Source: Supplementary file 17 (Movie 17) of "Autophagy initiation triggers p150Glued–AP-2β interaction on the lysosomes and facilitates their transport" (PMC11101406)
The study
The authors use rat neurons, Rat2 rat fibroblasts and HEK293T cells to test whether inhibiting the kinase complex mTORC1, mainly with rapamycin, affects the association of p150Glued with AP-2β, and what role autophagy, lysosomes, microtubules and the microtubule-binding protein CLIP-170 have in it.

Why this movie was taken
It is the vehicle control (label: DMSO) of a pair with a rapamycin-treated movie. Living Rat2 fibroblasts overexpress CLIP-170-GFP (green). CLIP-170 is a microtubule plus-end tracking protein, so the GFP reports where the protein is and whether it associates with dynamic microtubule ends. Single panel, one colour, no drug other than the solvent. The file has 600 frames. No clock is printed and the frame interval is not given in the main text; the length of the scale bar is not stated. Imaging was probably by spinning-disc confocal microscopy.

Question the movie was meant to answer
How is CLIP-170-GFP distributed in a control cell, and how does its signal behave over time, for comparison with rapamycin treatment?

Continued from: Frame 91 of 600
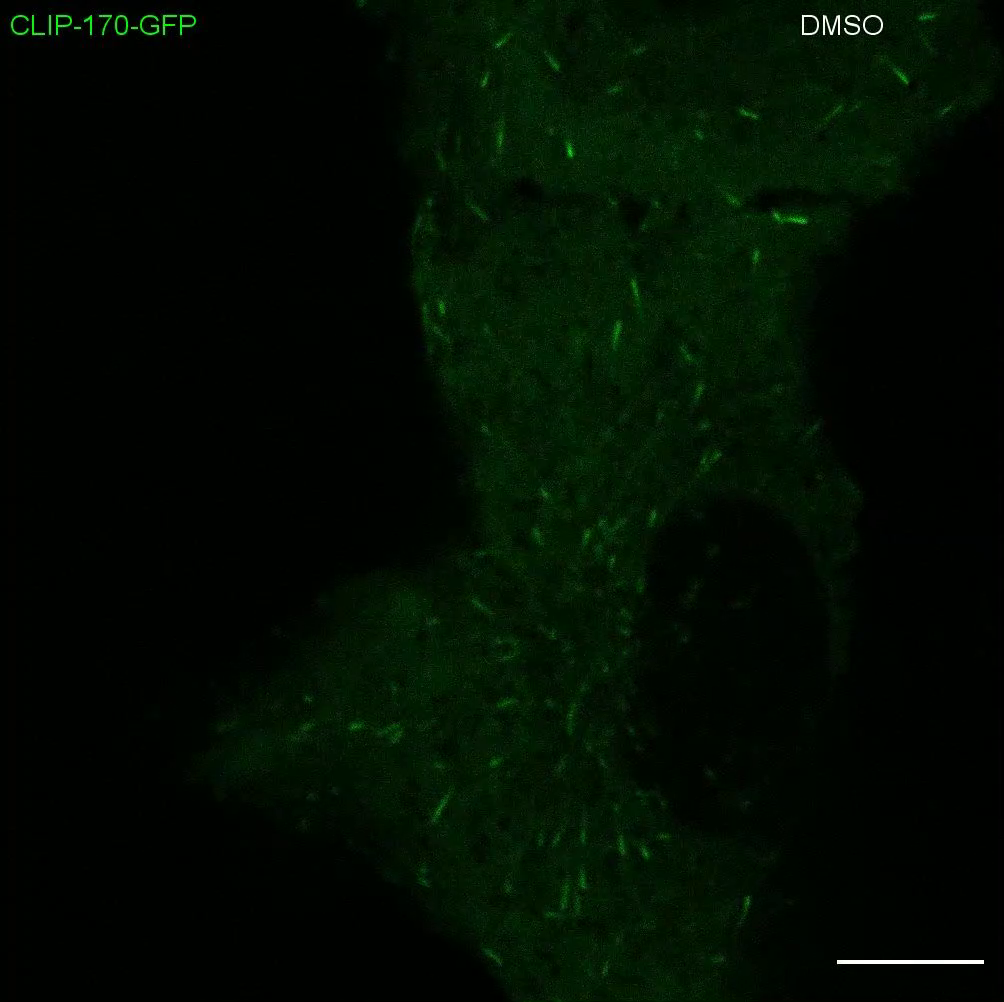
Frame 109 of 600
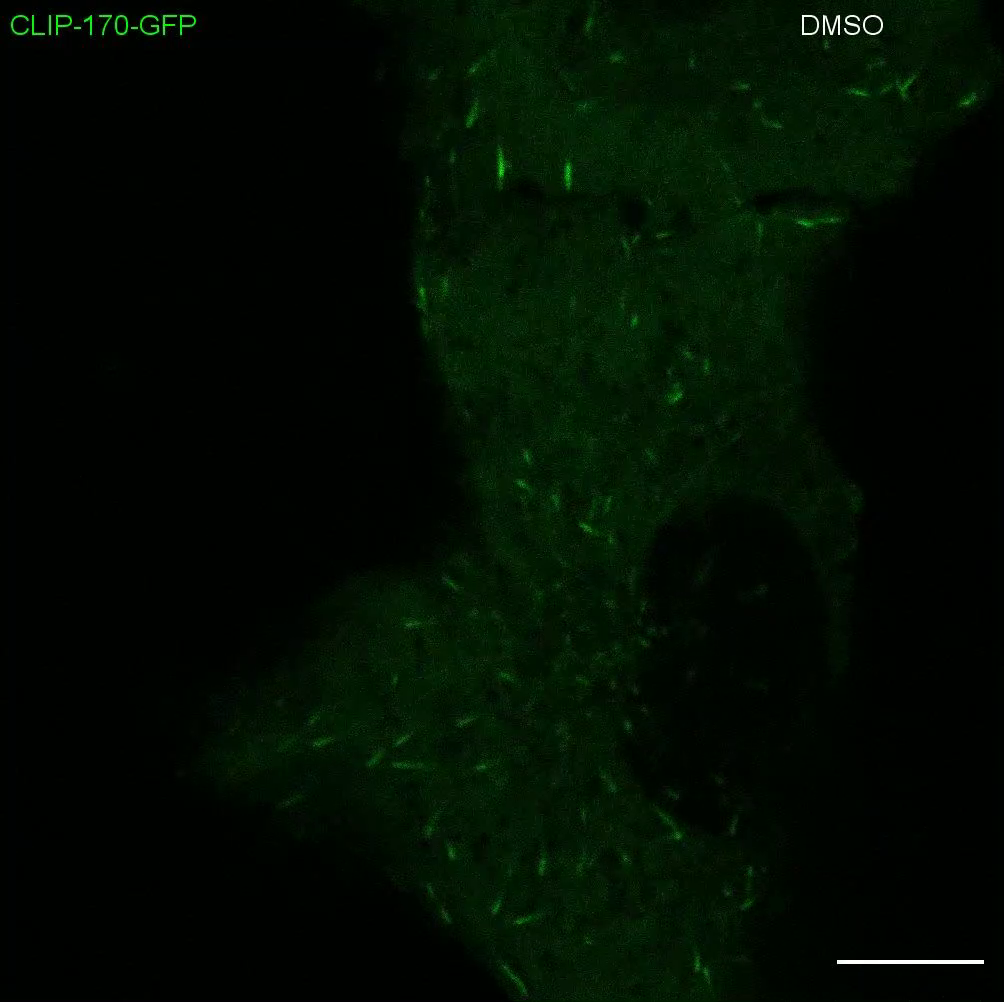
Microtubules are now reaching the cell-cell boundary head-on, and their fates differ. In the upper cell, two upright comets descend steadily until they nearly touch it; one slows at the end, yet both remain bright, so these tips are probably still adding tubulin and have not yet stalled or turned. In the lower cell, a comet climbs toward the dark gap and dims on approach, probably stopping growth. The long comet already beneath the gap creeps along the boundary and divides in two: a thinner tip moves ahead toward the free corner and a brighter one follows. Its length therefore came at least partly from two microtubule ends overlapping on one path.

Growth also ends well inside the cell. The parallel neighbour that had brightened in mid-cytoplasm soon fades, so any resumed growth was brief, and the remaining tandem comet climbs further before dimming short of the boundary. Contact with the margin is therefore not required to lose CLIP-170, though focus could contribute.

Toward the lower end, comets lie along the oblique cell edge, again suggesting cortical guidance. CLIP-170 remains tip-restricted.

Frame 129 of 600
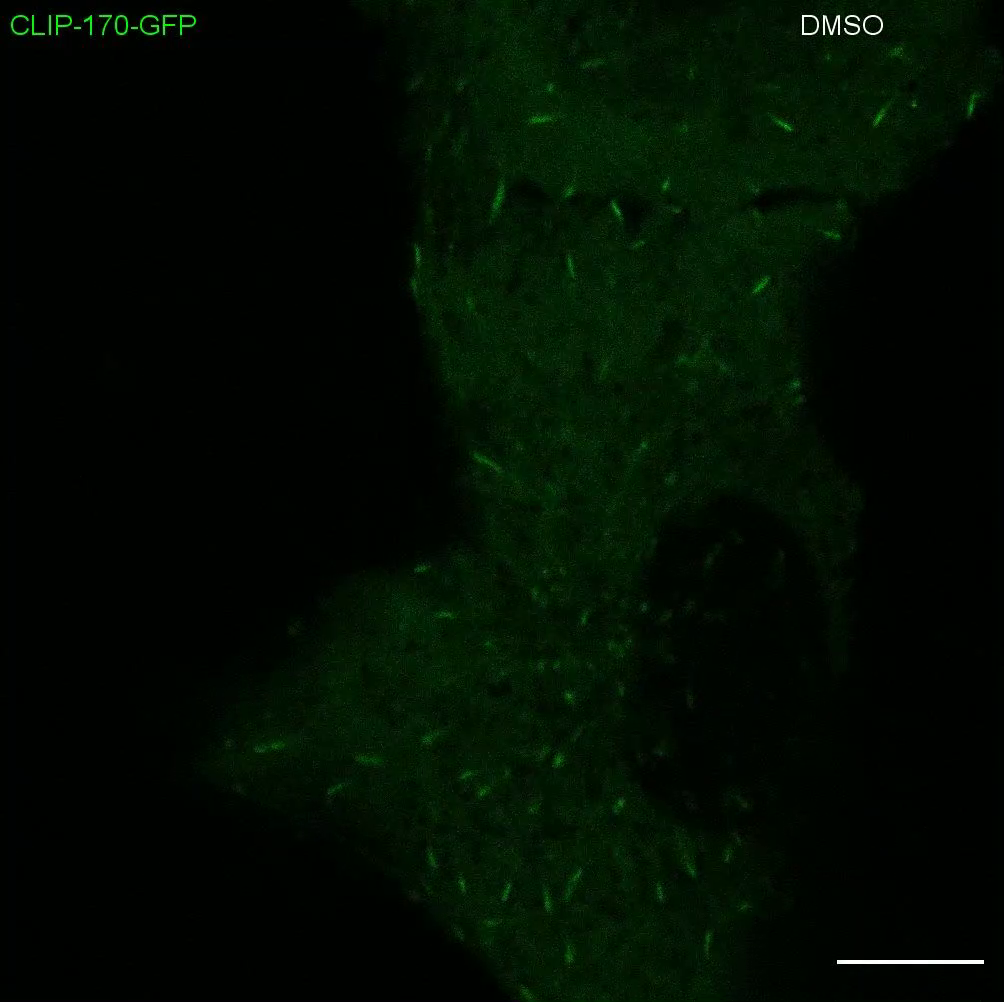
Microtubules that met the cell-cell boundary head-on are now following different paths. In the upper cell, one of the two upright comets tilts between the dark gaps, then shrinks and dims, consistent with growth ending at the contact. The other creeps downward and tilts beside its gap, keeping its CLIP-170, so that tip is probably still growing slowly, perhaps deflected by the cortex. From the lower cell, one tip climbs to the edge of the small middle gap while others still approach.

The two tips that had separated beneath the large gap also end differently. The thin leader is lost at the free corner, while the brighter follower swings obliquely, reaches the corner and stalls there, dimming. Two microtubules on nearly one path thus stop independently.

Away from the boundary, comets above the nucleus brighten and then fade into a weak patch, again showing that growth can end inside the cell. Another long comet advances steadily toward the lateral edge, and comets still fan out toward the lower end, maintaining the tip-restricted population.

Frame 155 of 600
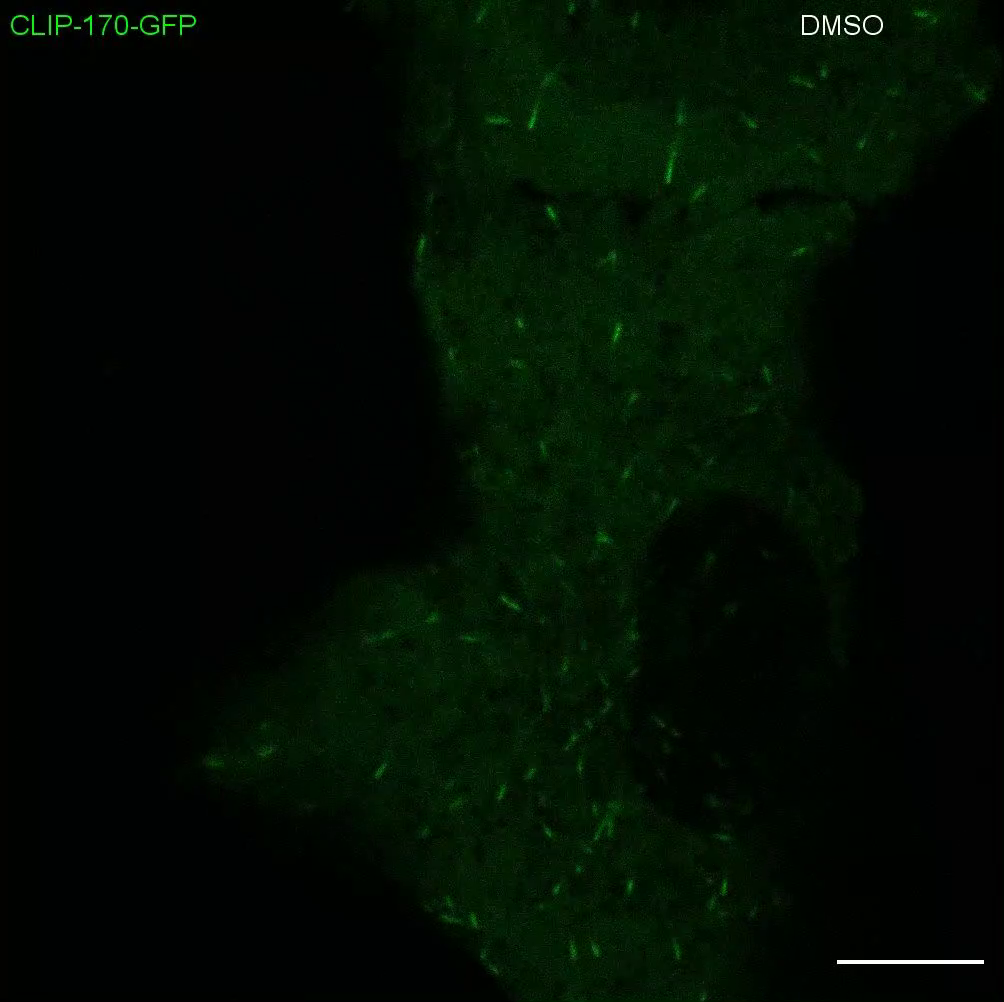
Microtubule growth at the cell-cell boundary is being replaced tip by tip. Both comets that reached it from the upper cell, including the one I judged still growing beside its gap, now fade, so growth there probably ended. Meanwhile a new comet in the upper cell descends toward the boundary, brightening and lengthening, with a dimmer segment behind it on the same line. The break between them suggests two tips sharing a track, although faster growth or slower release of CLIP-170 from the lattice could also stretch the signal.

From the lower cell, one comet climbs steadily right up to the boundary and stays bright, whereas another dims as it nears the free corner. The long comet heading for the lateral edge fades on arrival, while one lying along that edge keeps advancing, consistent with loss after a head-on approach and continued growth along the cortex.

Above the nucleus, a loose wave of small comets appears and some climb outward, resupplying this region from the perinuclear side.

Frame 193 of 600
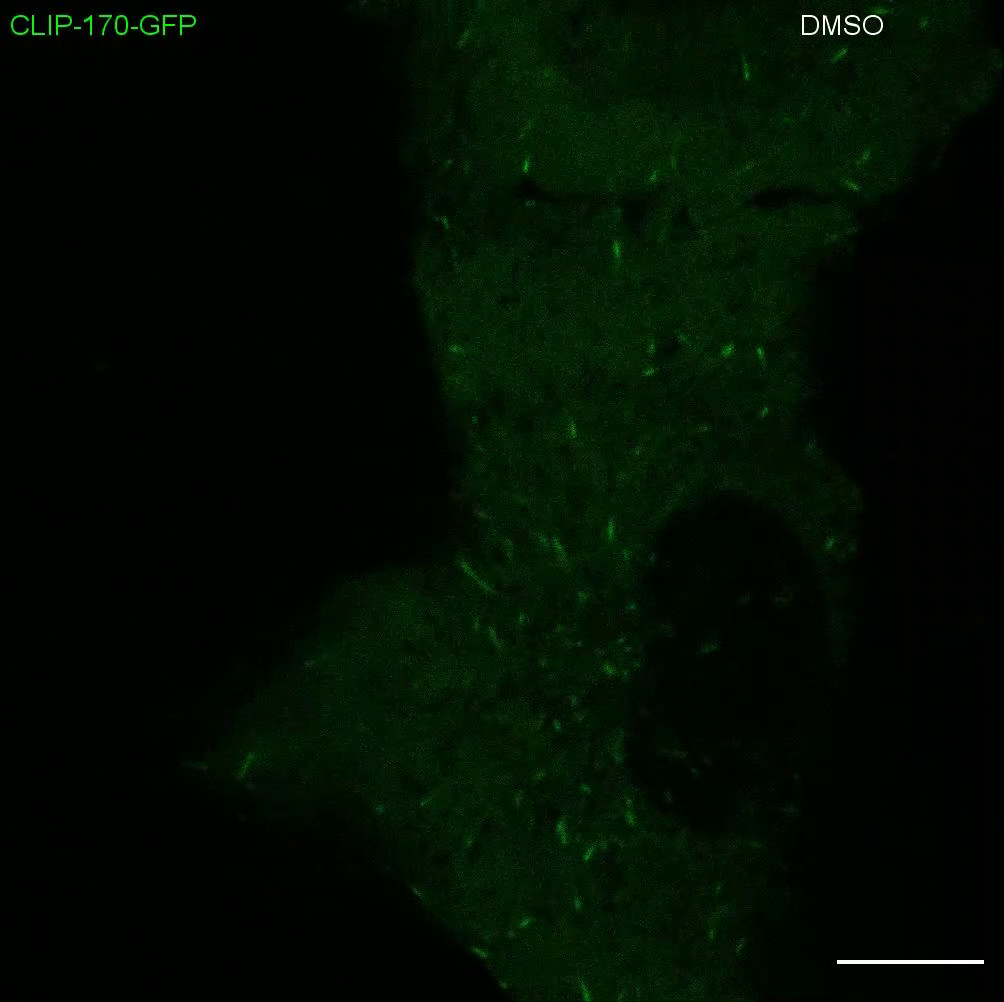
Microtubules from both cells are still growing head-on toward their boundary. In the upper cell, the long comet descends and slips between two small dark gaps, past the boundary line, before slowing and fading. The newly visible gap beside its path suggests a finger of upper-cell cytoplasm interlocking with the lower cell, although overlapping cells are also possible. The boundary is therefore probably not the straight barrier I had assumed.

In the lower cell, two comets climb one line toward the middle gap. The leader slows at the contact and loses its CLIP-170, while the follower keeps advancing, still bright, so these neighbouring tips are controlled individually. Mid-cytoplasm, a kinked pair separates again, another temporary meeting.

In the protrusion, a comet moves outward along the upper side and dims, leaving few tips there, whereas many small ones occupy the area beside the nucleus, consistent with continued supply from that region. CLIP-170 remains tip-restricted, without lattice coating.

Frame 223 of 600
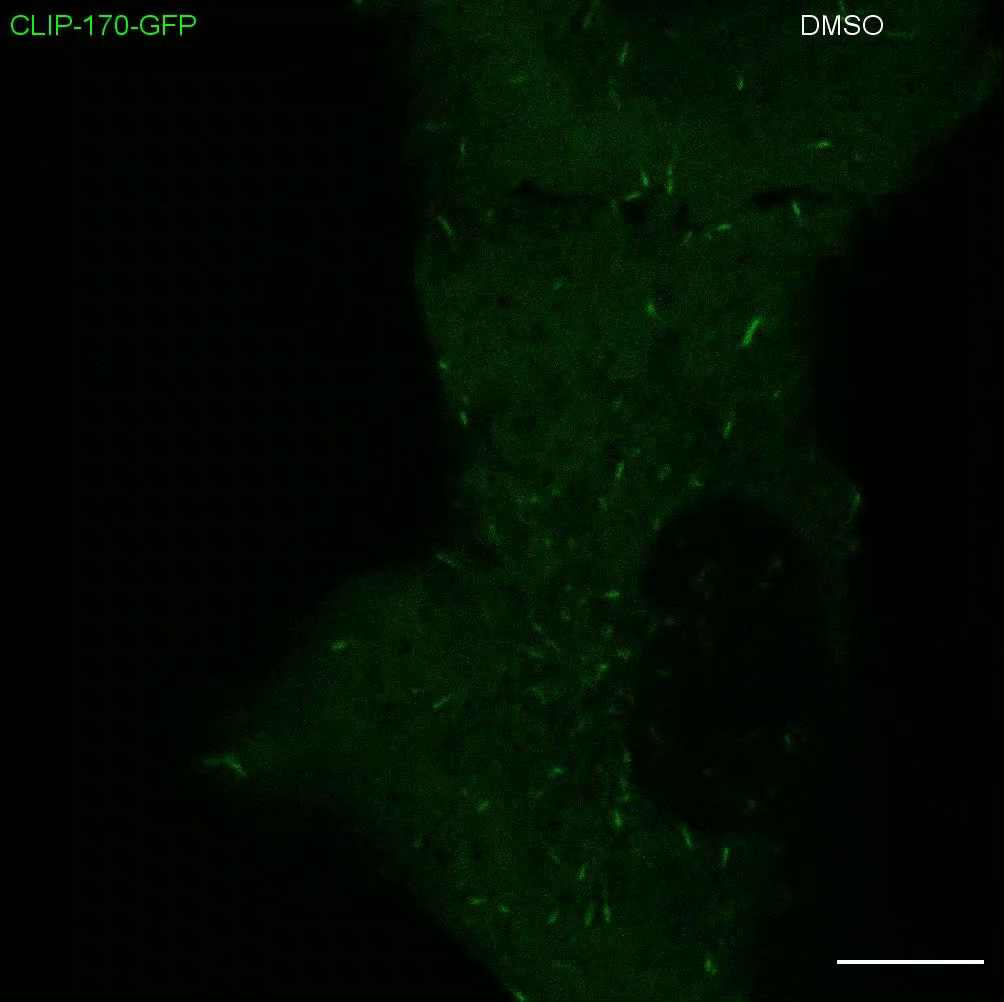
Neighbouring microtubules are sharing paths, so their tips merge into single bright dashes while others stop at the margins. In the lower cell between nucleus and boundary, a short comet that hardly moves is joined from below by a second tip. The bright spot then stretches, with a dim front end moving ahead of a bright rear, into the brightest dash in view. Its advance stays within the range of other comets, so overlap explains its length and brightness better than faster growth. At the protrusion tip, two separate comets likewise meet and blend into one bent dash, repopulating that margin.

The follower that was approaching the middle gap reaches it and fades as its leader did. Another tip growing sideways toward the free edge also dims on arrival. From the upper cell, an oblique comet slides to the gap's edge and flattens along it, probably turned by the cortex, as upright ones descend nearby.

Around a dark vesicle-like spot, two comets meet in an inverted V, after which one remains visible. Others fan toward the lower end. CLIP-170 remains tip-restricted.

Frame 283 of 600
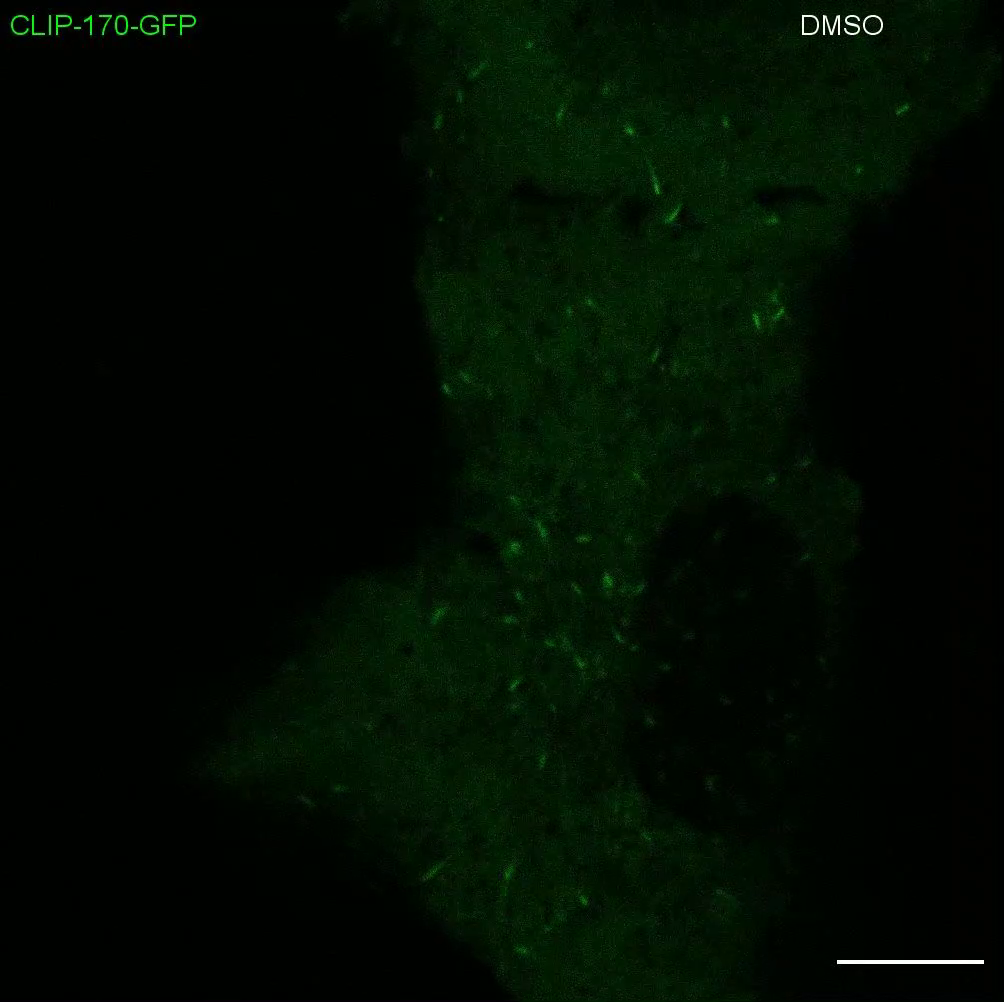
A burst of microtubule growth spreads from a small site beside the nucleus. A compact patch of CLIP-170 forms there and breaks into several short comets that move apart. This is how tips would look if they started close together at a centrosome or Golgi-linked site, which is unlabelled here; regrowth from short rescued ends is also possible. Tips remain densest in this region, while the protrusion has few: the bent pair at its tip is lost early and not replaced there by the end of this interval, although focus may contribute.

The brightest dash in the lower cell soon separates into two shorter comets, as expected for overlapping tips, and both then dim. Nearby, a comet appears to climb steadily to the cell-cell boundary and disappear around its arrival, probably because growth ended. Two roughly parallel comets creep toward the lateral edge and dim there in the same way. Tips keep occupying the space between the small dark gaps, including a long comet from the upper cell, which supports repeated use of that route and perhaps an interlocking finger of cytoplasm.

CLIP-170 stays tip-restricted, and the cytosolic pool changes little.

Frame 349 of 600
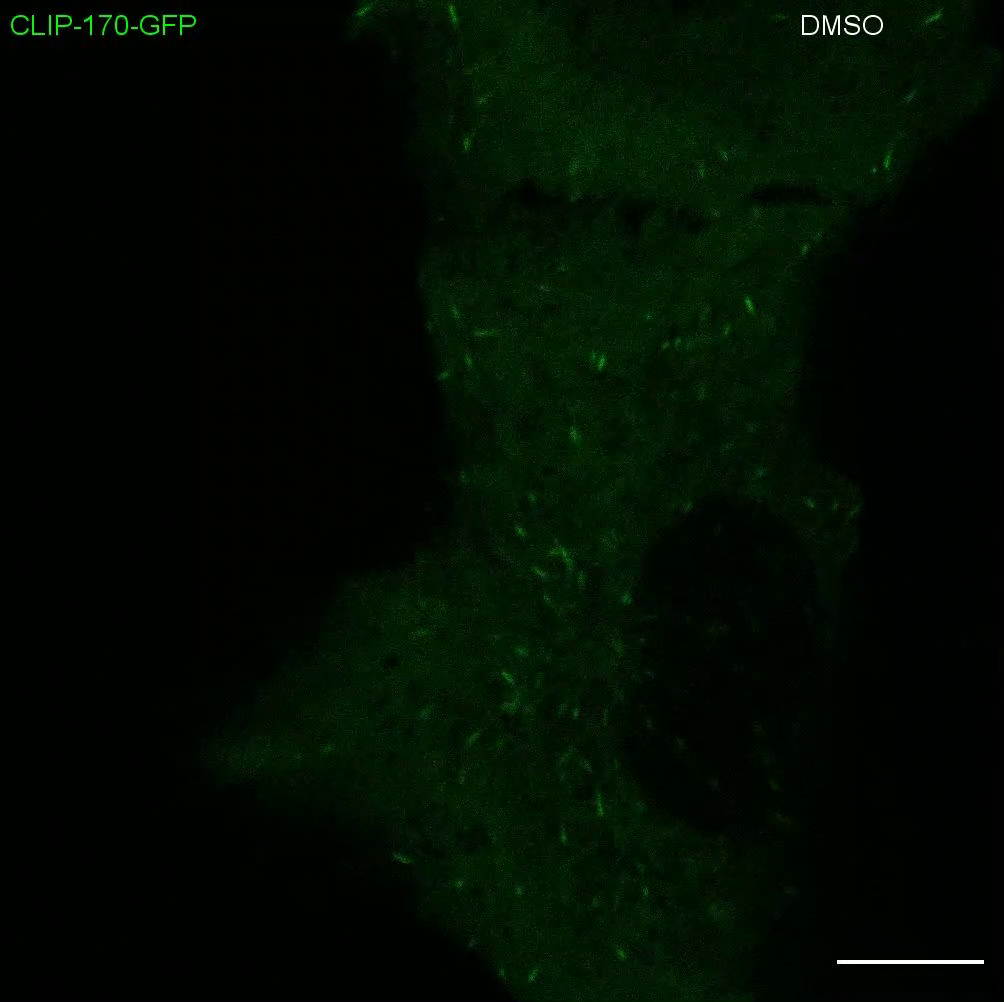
Microtubule growth continues in successive groups, each filling a margin and then dying away there. A cluster of comets near the lateral edge of the lower cell lengthens and climbs together toward the free corner at the cell-cell boundary. Fewer remain as it goes, and only a dim comet is left at the corner. Their tips probably share a cortical path and stop growing one after another, although some loss of count could be overlap.

The route between the small dark gaps is now empty: two tips met there, one remained, then it faded without replacement. Traffic through this passage is therefore intermittent, not constant. The protrusion is also refilled, with comets reaching its tip midway through the interval and then mostly fading, leaving largely diffuse CLIP-170.

Many short comets persist beside the nucleus and extend toward the lower end, while others occupy mid-cytoplasm, consistent with continuing perinuclear supply. CLIP-170 still marks only short segments, with no sustained lattice coating.

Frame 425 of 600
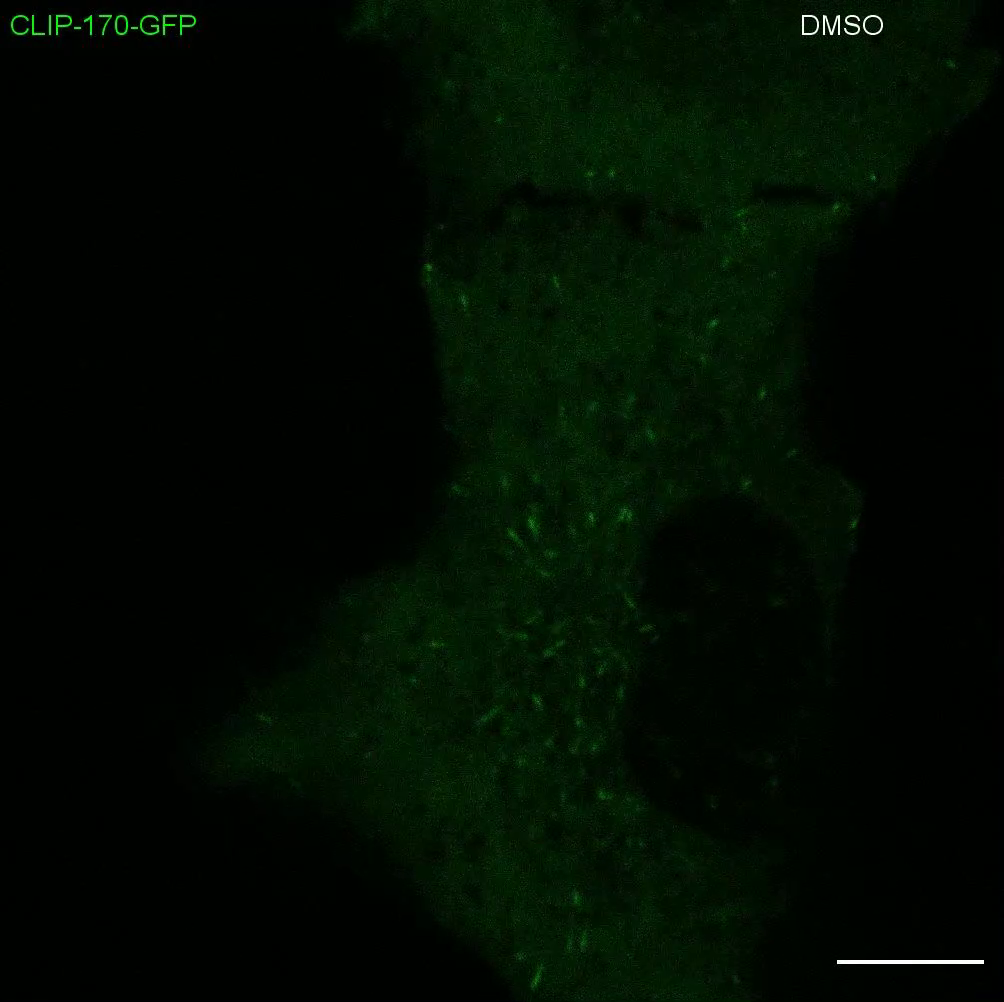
Microtubule growth is now concentrated beside the nucleus, where many short CLIP-170 comets point in different directions, while mid-cytoplasm and the margins are left with fewer. Earlier in the interval comets were more widespread between nucleus and boundary, and the perinuclear region itself briefly thinned before filling again. The crowd is therefore probably a fresh round of tips near the presumed organizing centre, either newly nucleated or rescued, before they disperse.

The boundary is approached from both cells. A tip from the upper cell descends into the passage between the small dark gaps, empty before, then stalls and dims. Others from the upper cell end at the edges of the gaps, while tips from the lower cell gather just below and beside the large gap, then dim, leaving weak remnants. Along the free lateral edge, a bright comet reaches the bend just below the boundary, stays near it and shrinks to a spot, consistent with a tip stalling and losing CLIP-170. The protrusion tip gains a comet briefly and loses it, whereas parallel comets continue to occupy the lower end.

The upper cell shows fewer bright comets by the end; fewer growing tips, focus or bleaching could explain this. CLIP-170 still marks only short segments, without lasting lattice coating.

